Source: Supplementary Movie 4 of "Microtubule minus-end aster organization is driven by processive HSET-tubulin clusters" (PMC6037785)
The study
The authors use purified proteins and cells to ask how HSET, a minus-end-directed motor that cross-links microtubules, organises them into bundles or asters, and whether soluble (non-microtubule) tubulin matters.

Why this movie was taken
It is a cell-free TIRF assay at 35 °C. Full-length human HSET tagged with EGFP was added with ATP, in BRB80 + 50 mM KCl, to GMPCPP-stabilised (non-growing) microtubules fixed to glass. The greyscale signal is presumably EGFP-HSET (no channel label is printed); microtubules have no separate colour here. Six panels: rows are 1, 10 and 20 nM EGFP-HSET; the left column has no added tubulin and the right has 2 µM soluble tubulin, as labelled in the frames (the supplementary description gives the columns the other way round). Microtubule polarity is not marked. The printed clock runs from 00:00 to 04:10 (min:sec), about 1 s per frame. Scale bar 5 µm.

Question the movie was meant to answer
How does HSET behave on single microtubules at each motor concentration, and does its behaviour differ with or without soluble tubulin?

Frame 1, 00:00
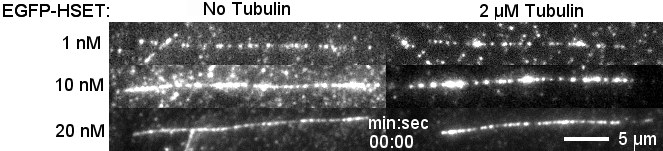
HSET is a dimer with two minus-end-directed motor heads at one end and, at the other, tails that bind microtubules by a separate, ATP-independent contact. In cells this lets it cross-link and slide neighbouring microtubules. In other work on one microtubule, HSET alone mostly diffuses with frequent reversals, while binding a partner that gathers it into oligomers makes runs more frequent (PMC13265731). Soluble tubulin could matter because the tail may bind it too, either competing with the lattice or joining several motors into one team. Here the GMPCPP lattice neither grows nor shrinks and is fixed to the glass, so directed movement of the EGFP signal along it would report motor stepping.

At the start HSET is already bound in all six conditions. At 1 nM without tubulin it sits as small, separate puncta along the microtubule; with tubulin a few much brighter assemblies stand among similar small spots. At 10 nM without tubulin it coats much of the lattice, while with tubulin it forms large, intense accumulations separated by small puncta and sparsely occupied gaps. At 20 nM it lines the microtubule almost continuously in both, but with tubulin it is more beaded and brightest over the last 2–3 µm at one end, where a minus-end-directed motor might collect. The bright assemblies are probably multi-motor clusters, but panel contrast seems to differ, so intensities cannot be compared directly, and one frame cannot show whether anything moves.

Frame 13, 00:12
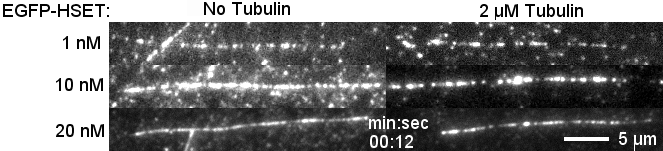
HSET with tubulin is walking one way along the microtubule at 10 and 20 nM. At 20 nM the beads in the coat shift together toward the bright end at about 0.1 µm/s, and one covers roughly 1 µm in 8 s. At 10 nM a very bright assembly appears between 00:06 and 00:07, beside one that stays put. It probably landed from solution as a ready-made cluster. It then begins to separate from its resident neighbour, heading toward the other large accumulation, while a smaller punctum farther back moves the same way by about 1.3 µm in 12 s. Movement past neighbours that stay fixed rules out stage drift, and a shared heading is what a polarity-reading motor should give.

Without tubulin HSET exchanges or hops instead. At 1 nM puncta appear, fade and regroup within about 2 s, and none keeps a heading that I can follow, as short-lived or diffusive contacts by small motor units would look. The oblique filament there brightens and dims, perhaps as a loosely held microtubule swings in and out of the TIRF field. At 10 nM the coat reshuffles with no clear drift, and the 20 nM coat flickers in place. At 1 nM with tubulin bright spots rearrange, but I cannot link them into runs.

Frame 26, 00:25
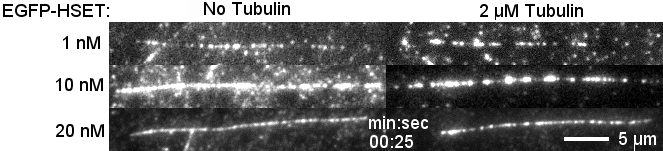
HSET clusters with tubulin keep stepping toward the same end. At 10 nM the large assembly that appeared at 00:07 moves about 1.1 µm further in 13 s (roughly 85 nm/s), opening clear lattice between itself and the neighbour it started beside, which has not moved. A smaller cluster ahead of it sets off around 00:17. Another, on a faintly decorated stretch beyond the main row, runs about 1.9 µm at roughly 120 nm/s. At 20 nM streams of beads move through the coat toward the bright end at about 0.1 µm/s, so even a crowded lattice carries traffic here. Because separate clusters share a heading while some bound spots stay still, teams of motors that always keep some heads attached explain this better than diffusion or regrouping.

Without tubulin HSET's contacts turn over in place. At 1 nM one stretch of puncta almost vanishes around 00:21 and is repopulated by 00:23; at 10 nM gaps in the coat open and refill without a consistent drift, and the 20 nM coat shows no shared movement. At 1 nM with tubulin a bright patch near one end of the occupied stretch stays put while other spots change; it could be a stalled or end-held cluster, but polarity is unknown.

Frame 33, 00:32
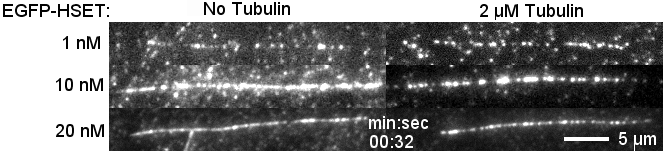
HSET clusters with tubulin are now moving on many parts of the lattice at once, all toward the same end. At 10 nM the brightest mobile assembly advances about 0.6 µm in 7 s (roughly 80 nm/s), and smaller clusters ahead of and behind it go faster, one of them more than 1 µm. At 20 nM the streams toward the bright end also continue, at nearly 0.14 µm/s. Shared direction on one microtubule is what a polarity-reading motor should give, whereas independent diffusion would scatter them. The large assembly moves more slowly than the small ones; extra tails gripping the lattice may add drag, though I am guessing.

Without tubulin at 10 nM gaps in the coat open and refill within seconds, without steady drift, and the 20 nM coat fluctuates in place. At 1 nM one HSET cluster stays near the oblique filament while puncta elsewhere turn over. That filament lights up along its length at 00:26–00:27, then mostly fades.

At 1 nM with tubulin the patch I called possibly stalled has weakened, which counts against a stable end-held cluster. A broad group appears elsewhere by 00:31–00:32, too fast for the transport rate above, so binding from solution or diffusion is likelier.

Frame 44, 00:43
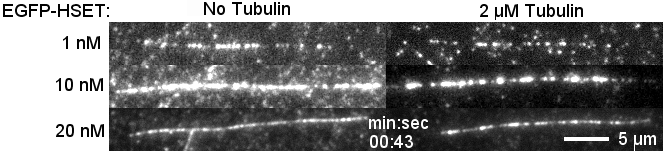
HSET with tubulin delivers motors along the lattice, and large and small clusters now behave differently. At 10 nM the large assembly that landed at 00:07 slows and stops by about 00:39, roughly 2 µm from where it landed. Smaller clusters keep going: one closes on the accumulation ahead at about 0.12 µm/s, and another has run about 3 µm since 00:24 to build a compact accumulation at the far end of the bright row. That accumulation therefore gains at least some motors by transport, although polarity is unmarked and the lattice carries fainter puncta beyond it. At 20 nM beads stream toward the bright end at about 0.15 µm/s, one of them running past a spot that stays fixed. Some HSET is therefore anchored on the lattice that other motors use as a track.

Without tubulin HSET keeps exchanging. At 10 nM breaks open near one end by 00:41 and have refilled by 00:43, and a bright clump near the other end at 00:34 is gone two seconds later; the 20 nM coat has no shared heading. At 1 nM motors on the main microtubule regroup while decoration of the oblique filament comes and goes.

At 1 nM with tubulin the broad group seen at 00:32 disperses within two seconds, which favours transient binding over transport.

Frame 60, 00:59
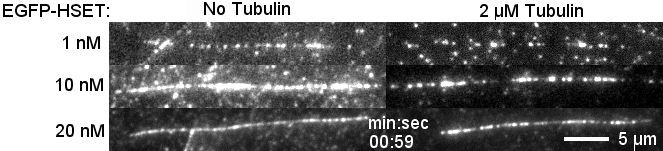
HSET with tubulin at 10 nM clears a stretch of lattice by two different routes. A moving cluster walks into the accumulation ahead and merges with it by about 00:47, while the large assembly, stalled for some 9 s, vanishes between 00:47 and 00:48. Loss within a second probably means that it detached as a unit. A depleted stretch of about 4–5 µm remains between two dense groups, whose centres barely move to 00:59. A further small cluster walks about 1.6 µm in 15 s toward the second group. Teams can therefore feed a stationary accumulation, and a large assembly is not bound permanently. The compact accumulation at the far end of the row weakens, so motors are not trapped there.

At 20 nM with tubulin beads continue toward the bright end at about 0.1–0.15 µm/s; one train reaches its edge around 00:53, followed by another several micrometres behind.

Without tubulin at 10 nM a dense patch lasts at least 10 s while the coat elsewhere changes, so turnover is not always as quick as I suggested, but no march appears. At 1 nM puncta keep regrouping in both conditions, and the oblique filament brightens, fades and partly returns. The 20 nM coat without tubulin has no shared heading.

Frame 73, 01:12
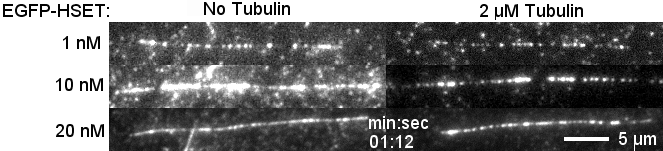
HSET with tubulin at 10 nM sends small teams out from assemblies that stay bound. The stretch previously depleted between the two groups is being repopulated from one side: faint puncta leave the edge of one dense group and walk about 1 µm in 12 s toward the other, the same heading as all earlier runs. The longer row splits by 01:03, opening a gap of about 2 µm on the trailing side that stays in nearly the same place through 01:12. The other dense assembly stays bound but mainly shrinks from one side, so the slight shift of its centre need not mean stepping. Dense assemblies probably gain and lose motors while many attachments hold them in place, with part of the loss carried off by transport.

At 20 nM with tubulin a bright train that passed the fixed spot earlier keeps moving toward the bright end, now at a little over 0.1 µm/s.

Without tubulin at 1 nM a bright patch is lost by 01:01, yet one punctum then stays put from 01:06 to 01:12 and a patch builds about 1 µm beyond the lost one. My earlier two-second turnover was therefore too general. At 10 nM dense stretches rearrange and a new break has opened by 01:12, without steady drift; the 20 nM coat also stays in place.

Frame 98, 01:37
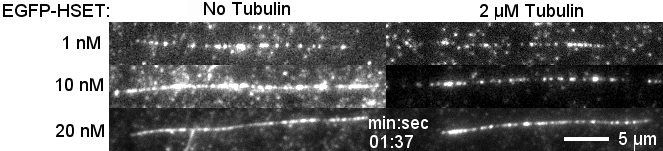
HSET with tubulin at 20 nM completes a long run: a train of motors followed from about 00:10 reaches the edge of the bright end around 01:20, some 9 µm away, at an average of 0.13 µm/s. A new cluster appears at 01:25–01:27 toward the opposite end and sets off the same way. Such runs far exceed what brief, independent contacts should give, so these are probably teams, and the bright end is probably the minus end because HSET is minus-end-directed.

At 10 nM the large assemblies are breaking up into a finer row of puncta. The gap of about 2 µm had largely filled by 01:16, and the two groups flanking it thin into separate spots by 01:37, while an assembly farther along stays in roughly the same place. The puncta crossing the once-depleted stretch keep walking slowly, about 2 µm in 25 s, so thinning combines directed departure with exchange.

HSET without tubulin at 1 nM nearly vacates a stretch of several micrometres at 01:29, and a row of puncta occupies it by 01:33. Stepping at about 0.1 µm/s could not cover that distance, so binding from solution or fast diffusion is likelier. At 10 nM breaks open and refill without consistent direction, and the 20 nM coat shows none either. With tubulin at 1 nM puncta repeatedly occupy one region, possibly a favoured site or chance rebinding.

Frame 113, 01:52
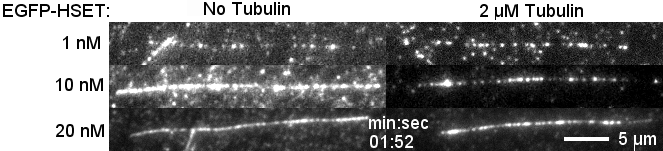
HSET with tubulin at 10 nM shows its clearest directed run of recent tens of seconds. A small cluster leaves a bright row and walks nearly 3 µm in 18 s (about 0.15 µm/s), a second punctum moving alongside it, both with the same heading as before. Farther ahead, another group behaves differently: it stays on the same stretch, loosens, and regroups into a compact bright cluster by 01:50–01:52. Mobile teams and retained assemblies therefore coexist on one lattice, and local recruitment or coalescence, with several attachments holding motors, probably explains the second.

At 20 nM with tubulin at least two trains move toward the bright end. The one that appeared at 01:25–01:27 advances about 2 µm, and a neighbour that had been stationary starts to move and covers a similar distance. A pause followed by a run suggests that bound motors can switch between holding and stepping.

Without tubulin at 1 nM a row of puncta occupies one stretch at 01:47, lies roughly 1 µm away at 01:50, then appears slightly back by 01:52. If it is the same group, that reversal suits diffusion; rebinding is equally possible. HSET also decorates the oblique filament again. At 10 nM a break at 01:40 has filled by 01:44, and the dense coat separates into puncta by 01:47 before regrouping. At 1 nM with tubulin puncta still revisit one region.

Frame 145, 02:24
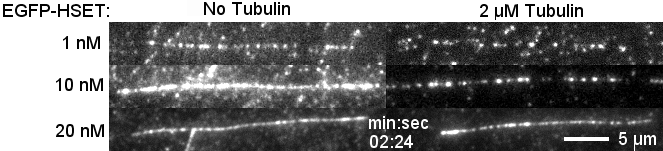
HSET with tubulin at 20 nM carries steady traffic into the bright end. Trains cross the middle of the microtubule at 0.15–0.18 µm/s, one covering about 4 µm in this interval, and the end brightens into an elongated accumulation by 02:19–02:24. Delivery by motors that step one way and then linger at the end explains this better than local binding alone, and for a minus-end-directed motor it marks that end as the probable minus end.

At 10 nM the cluster that ran earlier arrives beside a bright row, pauses for some 9 s, then resumes in the same direction at only about 60 nm/s. The compact cluster formed by 01:52 meanwhile broadens by 01:57 and loosens into a spaced row around 02:08, with brighter spots regrouping on the same stretch by 02:24. A sparsely occupied gap, opened partly by the departing cluster, lasts from about 02:03 with faint puncta crossing it. Stepping, pausing and local exchange all act here.

Without tubulin at 1 nM puncta repeatedly reoccupy one stretch and decoration of the oblique filament comes and goes. At 10 nM breaks open and refill within seconds, as before. The 20 nM coat there flickers without a common heading.

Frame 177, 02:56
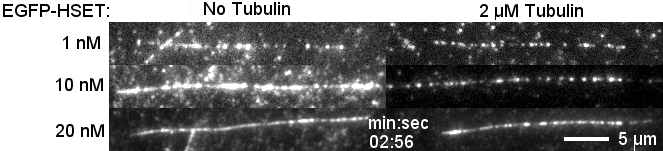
HSET with tubulin at 10 nM gains a new walking cluster. A compact bright spot appears within a second at 02:35 on an empty end of the occupied stretch and moves about 2 µm toward the rest of the row by 02:56, at roughly 0.11 µm/s. A second punctum follows from nearly the same place about 14 s later. Farther along, a punctum moves the same way at some 70 nm/s. The sudden start suggests that teams land from solution already assembled. Around them the brighter groups have thinned by 02:35, and puncta bridge the sparsely occupied gap by about 02:40, so that lattice was bindable and only temporarily empty.

At 20 nM with tubulin the end accumulation weakens around 02:35–02:45 and partly recovers by 02:56. A group about 3 µm away walks into its edge from 02:35 at about 0.14 µm/s, so delivery accompanies the recovery, and losses must also occur.

HSET without tubulin at 1 nM nearly leaves one stretch by 02:35, forms a compact cluster there at 02:40, then spreads into puncta by 02:45, suggesting rebinding or diffusion. At 10 nM a break open at 02:29 has filled by 02:35 while others open elsewhere. The 20 nM coat without tubulin has no shared heading.

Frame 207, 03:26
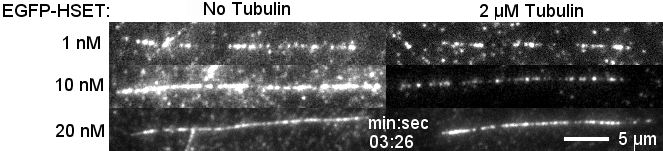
HSET with tubulin at 10 nM finishes the runs that began in the last interval. The cluster that landed at 02:35 reaches a stationary bright spot at 03:08, nearly 4 µm from its landing site at an average of 0.11–0.12 µm/s, and its follower covers about 3 µm before fading around 03:13. Farther along, slower puncta advance the same way at about 50 nm/s. A bright group forms beside a depleted stretch at 03:01, and puncta reoccupy that stretch by 03:06. The population is now smaller and dimmer, to which photobleaching may contribute.

At 20 nM with tubulin a bright cluster waits from about 03:05, then runs about 1.7 µm toward the bright end. That end weakens around 03:06 and brightens again, as delivery and loss compete.

HSET without tubulin shows both fast turnover and longer retention. At 1 nM motors crowd into a bright patch at 03:01, nearly vacate that stretch by 03:06, and form a row again by 03:11, suggesting rebinding or fast diffusion. At 10 nM one dense patch stays within about 1 µm throughout the 30 s, shifting slightly both ways while breaks beside it open and refill. Crowding alone probably helps retain motors, perhaps through repeated recapture, but nothing marches. With tubulin at 1 nM motors regroup into three sets separated by sparse stretches.

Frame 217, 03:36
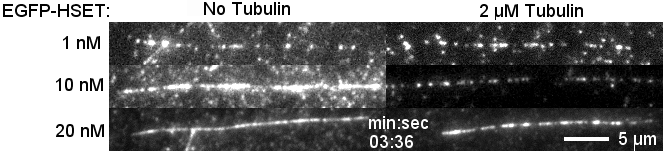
HSET without tubulin at 1 nM is retained where the oblique filament meets the microtubule, while the nearby lattice keeps exchanging motors. A bright patch stays at the crossing throughout, though its strength varies. Beside it, spaced puncta at 03:28 give way to a compact group a few micrometres away by 03:31, then spread again by 03:34. Two nearby lattices probably let heads and tails hold both filaments at once, a contact suited to cross-linking, although a better-attached filament or local crowding could also explain it. At 10 nM the coat nearly closes at 03:29, then breaks reopen.

With tubulin at 20 nM clusters in the middle of the microtubule keep walking toward the bright end, each by a little under 1 µm in these 10 s, and the end accumulation persists. At 10 nM motors leave a stretch of roughly 3 µm by 03:28. It stays sparse to 03:36, with faint puncta at times. Elsewhere on that microtubule one faint punctum creeps about 0.6 µm in the usual direction, so stepping continues weakly, but most of the emptying looks like unbinding. At 1 nM motors repeatedly brighten one region near an end. The 20 nM coat without tubulin shows no shared movement.

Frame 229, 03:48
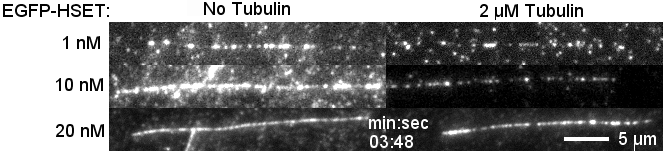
HSET at 1 nM without tubulin still holds the crossing, but less firmly. The patch there dims and tightens into one round punctum by 03:46–03:48, with another beside it on the microtubule, although motors light up the oblique filament around 03:42. The two-filament contact I proposed is therefore variable in strength, and a better-attached stretch of filament remains possible. Farther along, a group forms by about 03:40 and stays within roughly 1 µm while more puncta gather beside it, suggesting capture or diffusion rather than a march.

At 10 nM without tubulin one break stays open for about 4 s before others replace it, and part of the coat thins into puncta by 03:48.

With tubulin at 20 nM HSET keeps stepping toward the bright end, where the accumulation persists: one cluster advances about 1 µm in 12 s, and another slows to about half that. At 10 nM motors refill the 3 µm gap by 03:44, so that lattice was only temporarily empty. One bright spot holds its place, and a dim punctum creeps at no more than about 30 nm/s, much slower than earlier runs. Puncta also disappear from the far end; unbinding or weak signal could explain this. At 1 nM motors regroup.

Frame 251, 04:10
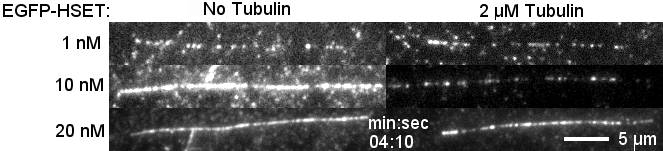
HSET with tubulin at 20 nM is still walking as the movie ends. A bright cluster that had slowed speeds up again and covers about 2.4 µm in 22 s (0.11 µm/s) toward the bright end, with other trains moving the same way behind and ahead of it. The end accumulation shortens, recovers by 03:59 and shortens again, so motors leave it as well as arrive. At 10 nM directed movement has almost disappeared: the bright group left at 03:48 loosens into a sparse row, and faint puncta return beyond the far end by 04:03. The signal on and around this microtubule has faded greatly since the start, so bleaching or loss of motors may hide runs.

HSET without tubulin at 10 nM closes its breaks locally: dense patches join into a continuous stretch of about 4.5 µm by 04:06. This holds to 04:10 with breaks still on either side, and its edges shift by no more than about 0.5 µm. Crowded motors are probably recaptured by nearby lattice, without directed transport. At 1 nM grouped puncta thin into separate spots, and the oblique filament is decorated at 03:55 and again around 04:03–04:06 before fading; at 1 nM with tubulin motors repeatedly reoccupy one region.

Overall, one-way runs appear only with tubulin and only at 10 and 20 nM.

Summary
HSET's motor heads and tails both bind microtubules, so single dimers can hop or diffuse while groups stay attached longer and can step together. At 00:00 HSET sits as separate puncta at 1 nM, with a few brighter assemblies when tubulin is present. At 10 nM it coats much of the lattice without tubulin but forms large accumulations with it, and at 20 nM it lines both microtubules. With tubulin, motors at 20 nM stream one way throughout, mostly at 0.1–0.18 µm/s, into a bright end; one train covers about 9 µm (00:10–01:20). At 10 nM clusters also share one heading (roughly 0.05–0.16 µm/s). A large one appears at 00:07, walks about 2 µm, stalls and vanishes at 00:48. Others run nearly 3 µm (01:35–01:53) and nearly 4 µm (02:35–03:08), among spots that stay fixed, before the signal fades. Without tubulin, motors at 1 nM leave and reoccupy stretches within seconds, and the 10 nM coat opens and refills breaks while some patches last tens of seconds; neither coat marches.

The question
Without tubulin, HSET exchanges or diffuses on single microtubules at 1 nM (01:29–01:33, 03:01–03:11) and forms fluctuating coats at 10 and 20 nM with no shared heading. With 2 µM tubulin, behaviour depends on motor concentration: no runs I could follow at 1 nM, clusters moving one way at 10 nM, and continuous one-way traffic at 20 nM. Tubulin and enough motor together therefore go with processive movement, probably of multi-motor teams; the movie does not show whether tubulin travels with them. In the companion movie of several HSET motors on one quantum dot, dots also run one way and gather at one end, which fits the team idea. The 10 nM coat without tubulin is displayed near saturation and could hide some movement; the 20 nM coat is not, and the same analysis finds the traffic beside it. I followed the printed column labels, since HSET alone is known to be mostly diffusive (PMC13265731). One microtubule per condition and unmarked polarity limit the comparison.

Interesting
First, at 20 nM with tubulin the end that traffic runs toward stays bright but fluctuates (00:00, 02:24, 03:26), and shortens by 04:10. It is probably the minus end, with delivery balanced by loss. I am confident of the direction, moderately of the explanation. Polarity-marked microtubules and photobleaching of the end would test it.

Second, at 10 nM with tubulin bright clusters appear within a second and then walk (00:07, 02:35), and one vanishes as suddenly (00:48). Teams may assemble in solution, land, run and detach whole. My confidence is moderate. Labelled tubulin and counting motors per cluster, with and without tubulin, would test it.

Third, stationary and moving HSET share one lattice: at 20 nM a train passes a fixed spot (about 00:35), and a stationary cluster starts to run (01:37–01:52). Tails gripping the lattice may anchor some motors, but inactive protein or lattice defects could too. My confidence is low to moderate. Tail-deleted HSET and repeated imaging of the same sites would help.

